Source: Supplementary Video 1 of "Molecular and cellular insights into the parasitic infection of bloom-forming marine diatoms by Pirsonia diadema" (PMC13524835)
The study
The authors set up a laboratory co-culture of the marine diatom Coscinodiscus, a single-celled alga with a rigid silica wall (frustule), and the single-celled parasite Pirsonia diadema, which has swimming flagellate zoospores. They study the interaction with imaging, genome and RNA sequencing, and drugs.

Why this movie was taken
It is part of the basic description of the co-culture over time. Diatoms in a 96-well plate were inoculated with P. diadema zoospores and imaged by automated microscopy (5x or 10x) at 18 °C; the caption mentions no drug. The caption names the host as C. granii, although related experiments also used C. radiatus. Left: brightfield. Right: the same field in the Cy5 channel (red), showing the diatoms' own chlorophyll autofluorescence; the parasite is not labelled. One frame every 6 h, 16 frames, described as 96 h in total; no clock is printed. Scale bar 200 µm.

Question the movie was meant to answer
Do the diatoms' brightfield appearance, size or chlorophyll signal, or the small particles around them, change after zoospores are added, and if so when and how uniformly across cells?

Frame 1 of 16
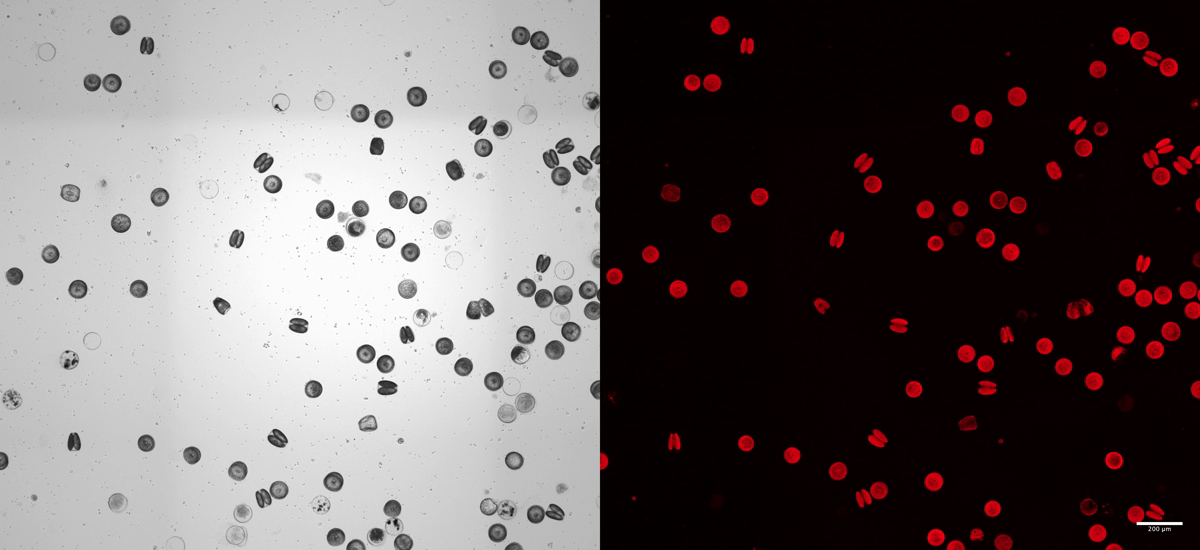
Most of the Coscinodiscus population is still alive and pigmented at the start, so the parasite has many potential hosts. Each diatom is one cell in a rigid frustule, two silica valves joined by girdle bands, with many small chloroplasts around a large vacuole. Intact cells are therefore densely filled in brightfield and emit strong chlorophyll autofluorescence. Lying face-on they are discs about 80–90 µm across; the paired narrow profiles are probably sister cells in side view that have divided and not yet separated, suggesting recent growth.

In other studies, Pirsonia zoospores attach to a diatom and push a pseudopod through the frustule, usually at the girdle. A feeding part inside digests the cytoplasm, while a part outside divides into new flagellates. The movie tests whether such killing spreads, read here through host contents and pigment.

The culture is already mixed. A minority are clear, nearly non-fluorescent frustules, and others hold shrunken or clumped contents with weak or patchy chlorophyll. These could be early infections or cells that were dying before inoculation; one frame cannot tell. The specks in the medium have a plausible size for zoospores, but without a label they could also be bacterial clumps or debris.

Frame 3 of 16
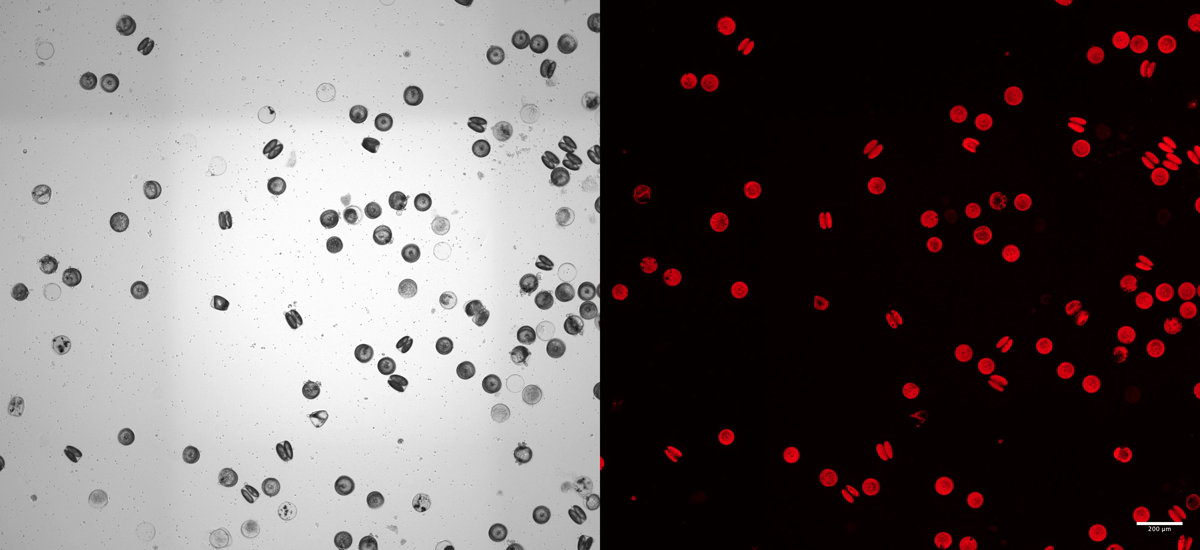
Infection now appears to be established in a minority of hosts. Over these 12 h, mainly in the second 6 h, several previously smooth diatoms acquire clusters of small bodies on their rims. These are probably Pirsonia auxosomes, the outside parts, enlarging and dividing while the trophosome feeds within, although unlabelled bodies could include attached debris. In the central group, one well-filled host has mottled chlorophyll by 6 h and a conspicuous cluster only by 12 h, while its immediate neighbour stays dense and bright. That fits digestion of individual hosts better than a culture-wide stress, and suggests that feeding inside can start before the outside part is large enough to notice.

One diatom near the upper right, already shrunken and dimmer at the start, is surrounded by a granular cloud at 6 h and is almost pigment-free by 12 h. The cloud itself emits weak chlorophyll fluorescence, unlike the free specks in the medium, so the protoplast has probably burst and spilled its contents rather than released a crop of flagellates. Most hosts keep strong chlorophyll, and the rigid frustules keep their diameter even as contents retract, so gradual loss shows first as patchy pigment.

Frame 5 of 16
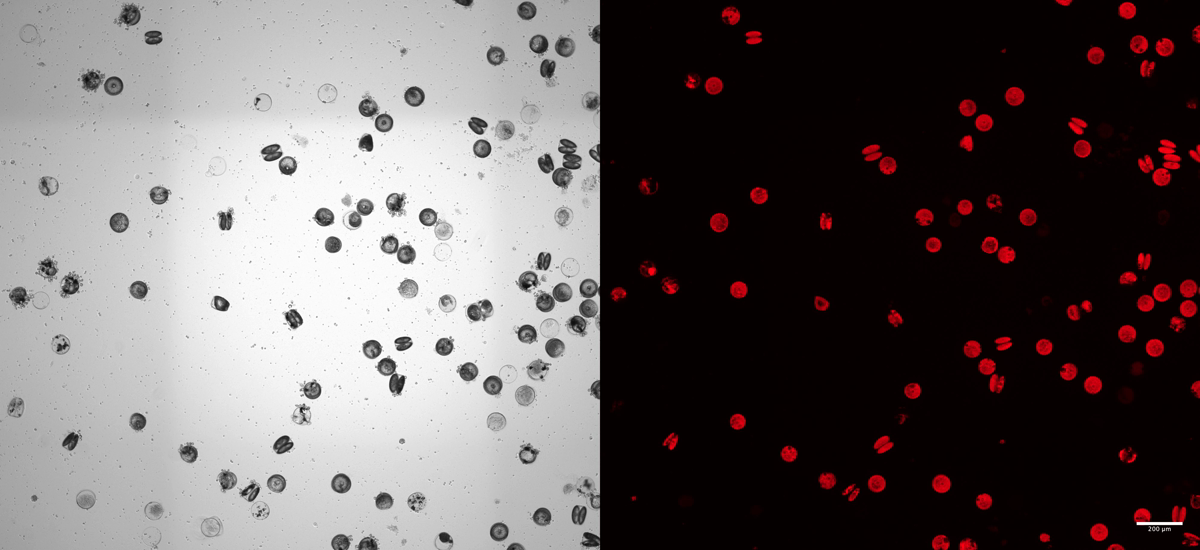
The infection is spreading through the host population and gaining speed within individual diatoms. In the upper-left pair, one host goes from nearly smooth and brightly pigmented to densely fringed within these 12 h, and its chlorophyll shrinks to a small remnant while its neighbour stays smooth and full. The three hosts clustered at the left edge are at different points of the same course: one was already fringed and patchy at 12 h, and by 24 h all three are fringed, two of them down to compact bright remnants. The pigment often goes first as notches at the cell edge, as expected if trophosomes entering at the girdle digest nearby chloroplasts before the rest.

The fringes thicken as the host loses pigment, which strengthens the reading that they are growing, dividing auxosomes rather than trapped debris. One fringed host at the lower right becomes a pale, granular disc with dark clumps by 24 h, its chlorophyll falling by about two thirds in the last 6 h. About half of its frustule was already cleared at the start, so it does not give a fair infection time, and its last loss may be lysis.

Hosts are out of step: a sister pair left of centre becomes fringed and notched only in the last 6 h, and many diatoms remain intact. Staggered first attachments or newly released zoospores could both explain this.

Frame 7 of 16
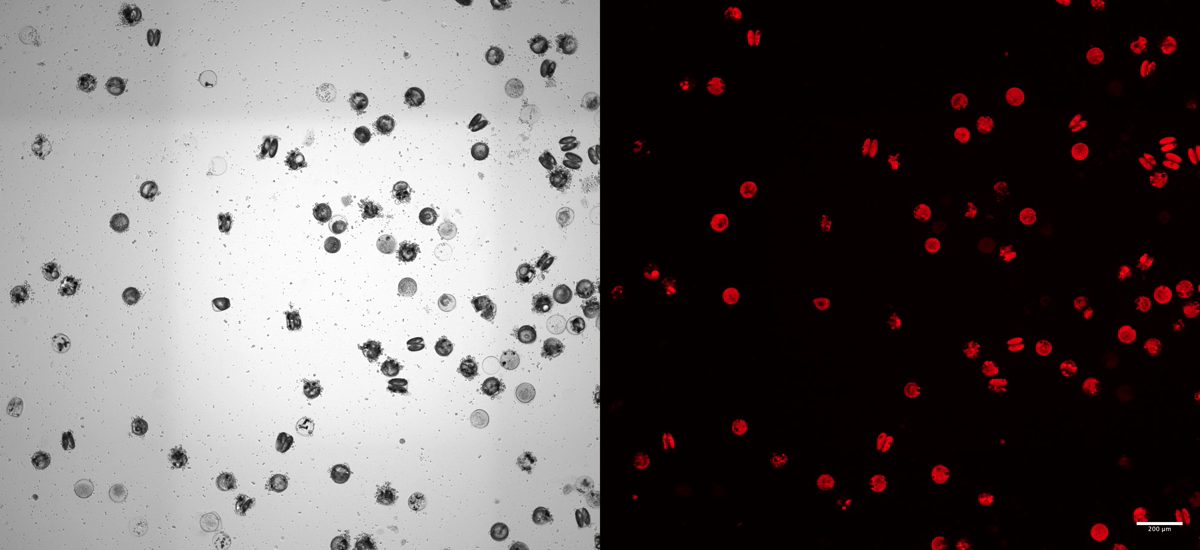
The epidemic has moved from a minority of hosts to much of the population, and individual diatoms are well into the course. Total chlorophyll falls from about 85% of its starting value to about two thirds. The sister pair left of centre, first clearly fringed and notched around 24 h, has lost about 60% of its chlorophyll by 36 h, so visible fringe to loss of most pigment takes roughly 12–18 h. A nearly smooth, full diatom beside the upper sister pair grows a fringe and a cleared interior within 6 h, then thickens its fringe as its pigment breaks up. Several central hosts follow, each probably fed on by many trophosomes at once.

At right of centre, the pale granular host with dark residue sheds almost all of its fringe. Mature auxosomes may be releasing flagellates, or they may detach early because their host has lysed. Free specks become about 20% denser, supporting new zoospores, though debris could contribute. One lightly fringed central host seems to become a dim, granular disc within 6 h, losing nearly two thirds of its chlorophyll, perhaps by lysis rather than gradual digestion.

Scattered diatoms remain smooth and bright, which argues against general culture decline.

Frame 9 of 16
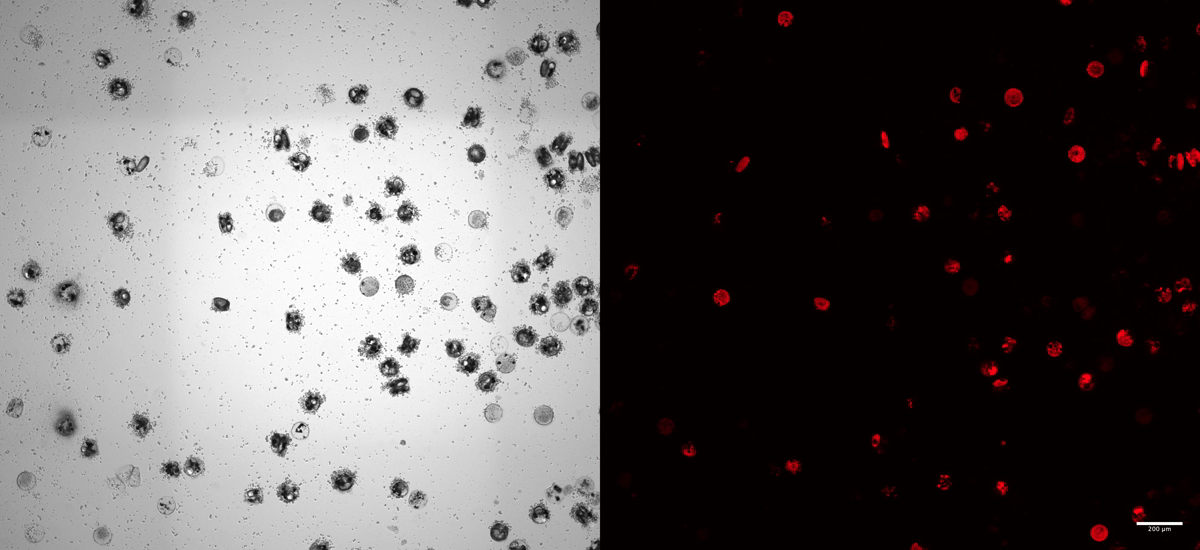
The epidemic is now feeding itself: most hosts carry dividing auxosomes, total chlorophyll drops from about two thirds to about a quarter of its starting value, and free specks become about 50% denser, best explained as released flagellates. Hosts missed earlier are being caught. A small central diatom, smooth and full at 36 h, is lightly fringed at 42 h and heavily fringed at 48 h, still with more than half of its pigment. A nearby sister pair also goes from smooth to thickly fringed, its chlorophyll down to less than half by 48 h. Rapid attachment by many zoospores would explain this better than growth of a few.

Sister cells need not die together: in the upper-left sister pair, one loses its pigment by 42 h while the other stays bright, as expected if each is invaded separately.

The specks do not settle on living hosts alone. Old, empty frustules that stayed nearly clean earlier now carry dense patches of specks, often at one edge, and two pale discs are ringed by them. Flagellates probably stick to or gather at shells with little left to eat, though passive trapping could do the same. A central diatom with retracted, dim contents nevertheless stays bare, so surfaces differ. A few bright, nearly smooth diatoms persist; one at the lower right has only just gained attached bodies.

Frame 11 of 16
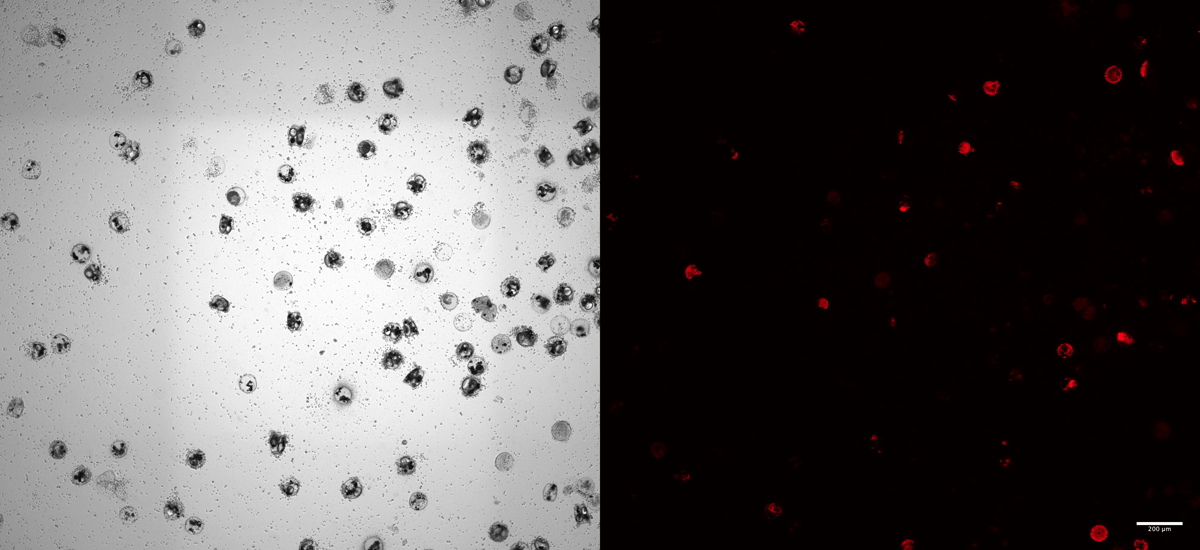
The epidemic is shifting from feeding to release: host material is largely used up, with total chlorophyll down to about 12% of the start, and many auxosome clusters are now dispersing, probably as flagellates, as free specks become nearly half as dense again. By 60 h many fringes are thinner, and several hosts are clear frustules holding dark, weakly fluorescent clumps, probably undigested residue. Near the centre, one host loses nearly its whole fringe between 54 and 60 h; another, lower left of centre, does the same and has a fresh cloud of specks beside it.

Late victims fall quickly. An upper-right diatom, nearly smooth and bright at 48 h, is thickly fringed with patchy chlorophyll at 54 h and almost dark at 60 h, faster than the earlier 12–18 h, probably because many zoospores attacked together.

One pale central disc loses most specks from its edge, but several clear frustules keep their dense patches, so attachment to emptied hosts is temporary on some shells and lasting on others. A bare diatom with retracted but bright contents appears to gain a few specks, so retraction alone may not protect. Very few bright diatoms remain. The one at the lower right has carried attached bodies since 48 h and its centre has dimmed, yet it keeps most of its chlorophyll, so attack does not always kill quickly.

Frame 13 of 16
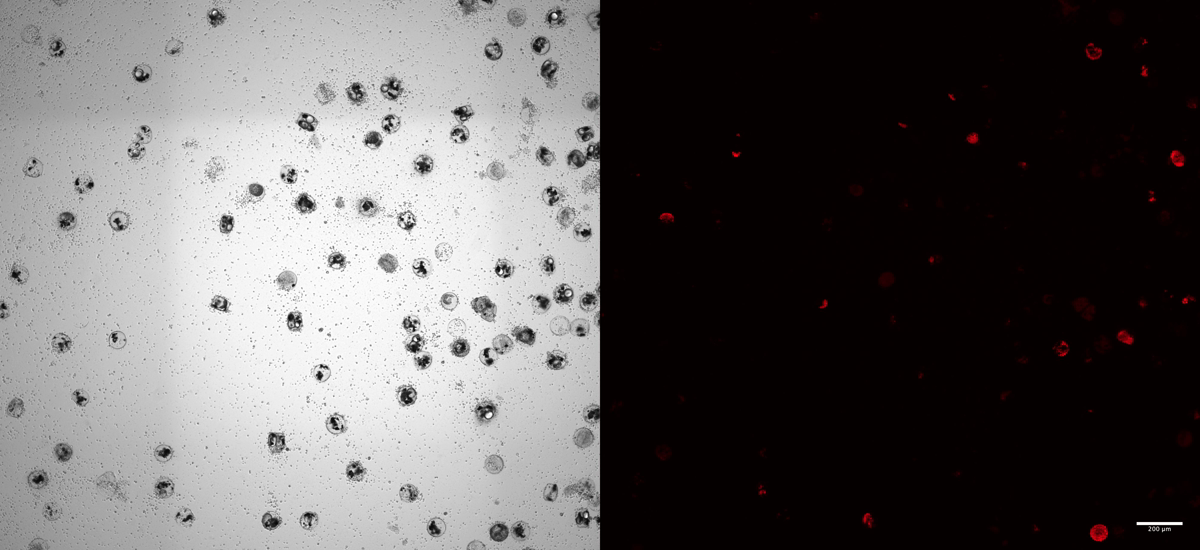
The epidemic is running out of living hosts, and the remaining infections are finishing. One pigmented diatom above centre loses nearly all visible chlorophyll between 60 and 66 h, then remains thickly fringed with specks around it at 72 h. Its pigment therefore disappears before its attached auxosomes do, as expected if they keep dividing on material already taken up by the trophosomes. An upper-right holdout goes from a nearly complete bright ring to a notched, open one. It has carried a few attached bodies since about 42 h, so it was being consumed slowly rather than escaping attack. The lower-right diatom, with attached bodies since 48 h, still keeps about three quarters of its chlorophyll around a dim centre.

Release continues elsewhere: in the cluster right of centre, one host sheds its fringe by 66 h, leaving a clear frustule and dark residue that barely change by 72 h. Trophosomes probably leave this material undigested. Free specks become about a third denser, although by now they probably include ageing flagellates and debris as well as fresh zoospores, and old empty frustules are now heavily loaded with them. The persistent silica shells show that the parasite consumes the cell without dismantling its wall.

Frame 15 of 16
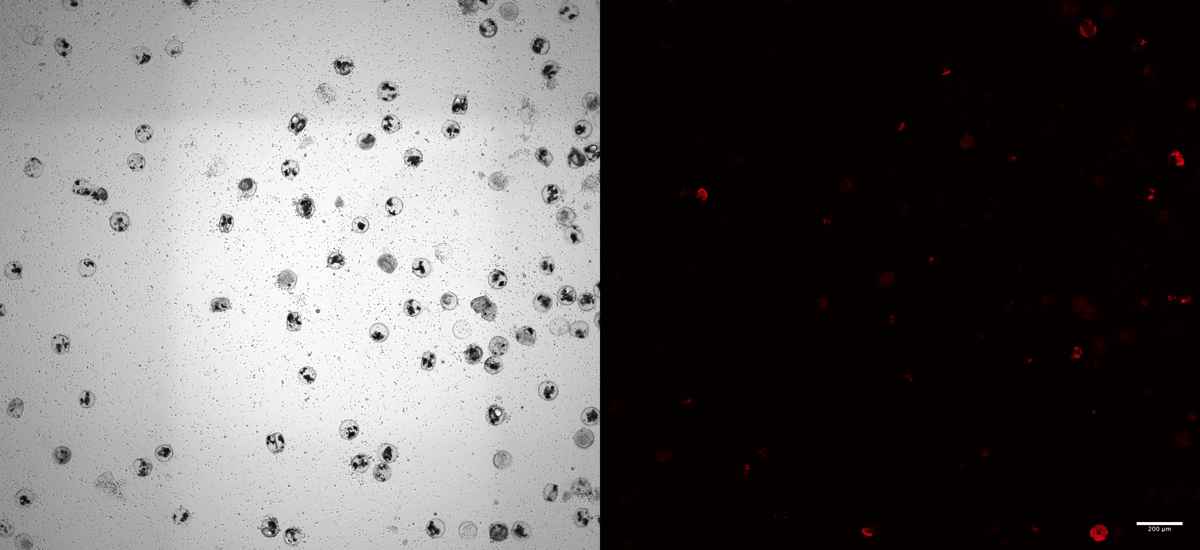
The last large set of infections is now completing release, and little living host remains to replace them. Above the field centre, two neighbouring hosts ringed by auxosomes or loose specks at 72 h are bare, clear frustules with dark residue by 78 h, and barely change afterwards. Release can therefore be nearly complete within 6 h, much faster than feeding. Right of centre, three touching fringed hosts also thin their fringes and drift apart, perhaps because auxosomes had been holding them together.

At least three remaining pigmented hosts end differently. One above centre, one right of centre and one below and left of centre still have chlorophyll at 78 h but become dim, granular cells with few auxosomes by 84 h, fitting sudden lysis better than gradual digestion. The first is caught in the act: at 78 h its retracted pigment has spread to fill the frustule, and the plume beside it emits weak chlorophyll fluorescence, so it is probably spilling its contents.

The upper-right holdout's ring breaks up further, and the lower-right diatom stays brightly pigmented but gains a gap at its edge. Free specks become only about 15% denser, so release is slowing. Zoospore numbers are probably no longer limiting; living hosts are.

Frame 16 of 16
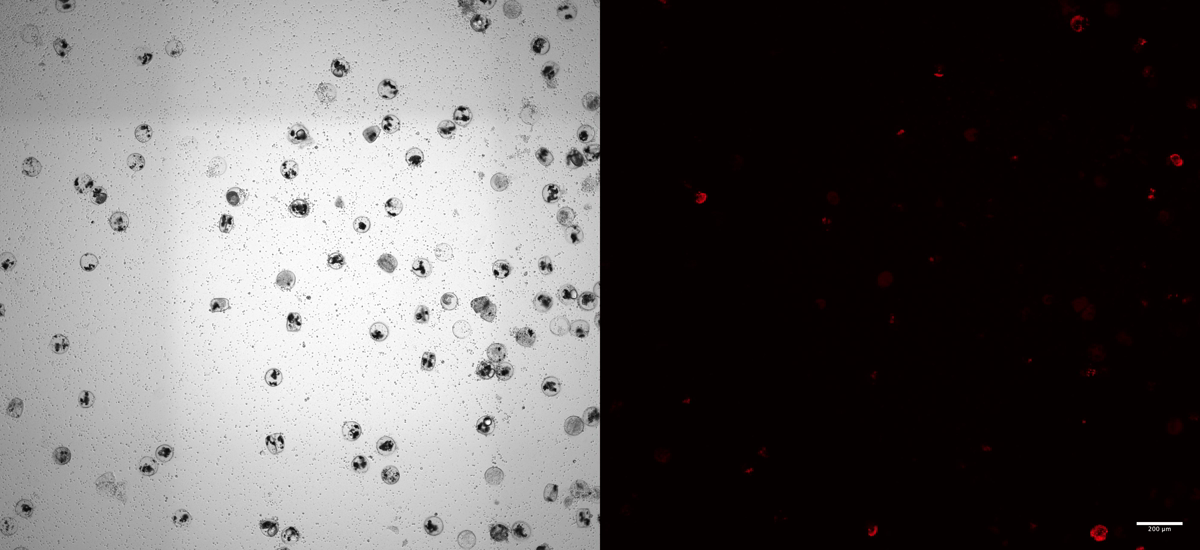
The epidemic is ending because Pirsonia has nearly exhausted its hosts: total chlorophyll is below 5% of its starting value. Between 84 and 90 h, the last auxosomes mature and disperse: a heavily fringed central diatom thins to a sparse halo of specks, and a host at the lower right of the central group and another below centre lose much of their fringes. A loose speck cloud left of centre also scatters, as expected of swimming flagellates, though drifting debris would do the same.

The lower-right holdout's edge gap widens around its long-darkened centre, but it still emits more than half of its starting chlorophyll about 42 h after attached bodies appeared on it. It was therefore not simply attacked late: few attachments may have penetrated, or this cell may resist digestion. The upper-right holdout is reduced to a broken arc.

The dim granular discs barely change and gain few auxosomes, supporting lysis without renewed feeding. Most frustules keep their size and dark residue, and two old empty shells that had collected specks have lost much of that load since 72 h. Free specks scarcely increase, and their viability is unknown; without fresh diatoms, further growth is unlikely.

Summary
Pirsonia turns living diatoms into new flagellates, each round supplying attackers for the next. In other studies, a zoospore attaches to the frustule, a trophosome digests the cytoplasm inside, and an auxosome outside divides into offspring. The unlabelled movie fits this cycle. At 0 h most Coscinodiscus were full and brightly pigmented, with a minority already pale or empty. By 12 h a few carried probable auxosomes; by 24 h fringes were common and chlorophyll was notched or patchy in several hosts. An early host pair lost most of its pigment within roughly 12–18 h of showing a fringe. Total chlorophyll was still about two thirds of its starting value at 36 h, fell to about a quarter by 48 h, when most hosts were fringed, and to about 12% by 60 h. From about 54 h release dominated: fringes dispersed, leaving frustules with dark, weakly fluorescent residue. Free specks, probably mostly flagellates, rose roughly sixfold, levelling off after 84 h. At 90 h less than 5% of the chlorophyll remained, mainly as fragments and a few partial rings, so the epidemic had nearly exhausted its hosts.

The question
Yes. Brightfield appearance, chlorophyll and surrounding particles all change strongly; frustule diameter barely does, because the silica wall persists while contents shrink. Attached bodies appear by 12 h (frame 3), patchy pigment and heavy fringes are common by 24 h (frame 5), chlorophyll falls most steeply between 36 and 54 h (frames 7–10), and mostly residue-filled frustules remain at 72–90 h (frames 13–16). Free specks rise from about 180 per mm² at 0 h to 440 at 48 h and 1,040 at 90 h. Timing is uneven: neighbours and sister cells differ, and a few hosts stay bright past 72 h. The movie answers timing and uniformity clearly, but cause and particle identity only partly, because it lacks an uninfected control and a parasite label.

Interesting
Hosts seem to die in two ways. Most lose pigment piecemeal beneath a fringe, but some become dim, granular discs within about 6 h, at several times through the movie. Two were seen beside a weakly chlorophyll-fluorescent cloud or plume, at 6 and 78 h, which points to bursting. Lysis could deny the parasite food, but similar discs exist at 0 h and the 6 h burst had no obvious fringe, so it may be unrelated to infection. Confidence is moderate for lysis, low for its cause; minute-scale imaging with a membrane-integrity dye and uninfected controls would test it.

Empty frustules are not ignored. Followed shells collect dense patches of specks from about 36–48 h, and some lose much of that load after 72 h. Flagellates may stick to bare silica or leftovers, so attachment alone may not require a living host; passive trapping is possible. Confidence is moderate for accumulation, low for its mechanism. Offering labelled zoospores live cells, freshly killed cells and cleaned frustules would test it.

Attack does not set one fixed killing time. Some late hosts lose nearly all their pigment within 12–18 h of being smooth, whereas the lower-right diatom keeps more than half of its chlorophyll 42 h after bodies attach. The number of successful penetrations, or the state of the host, may decide. Confidence is moderate for the difference, low for its cause; graded zoospore doses on single hosts and sister pairs would separate these.

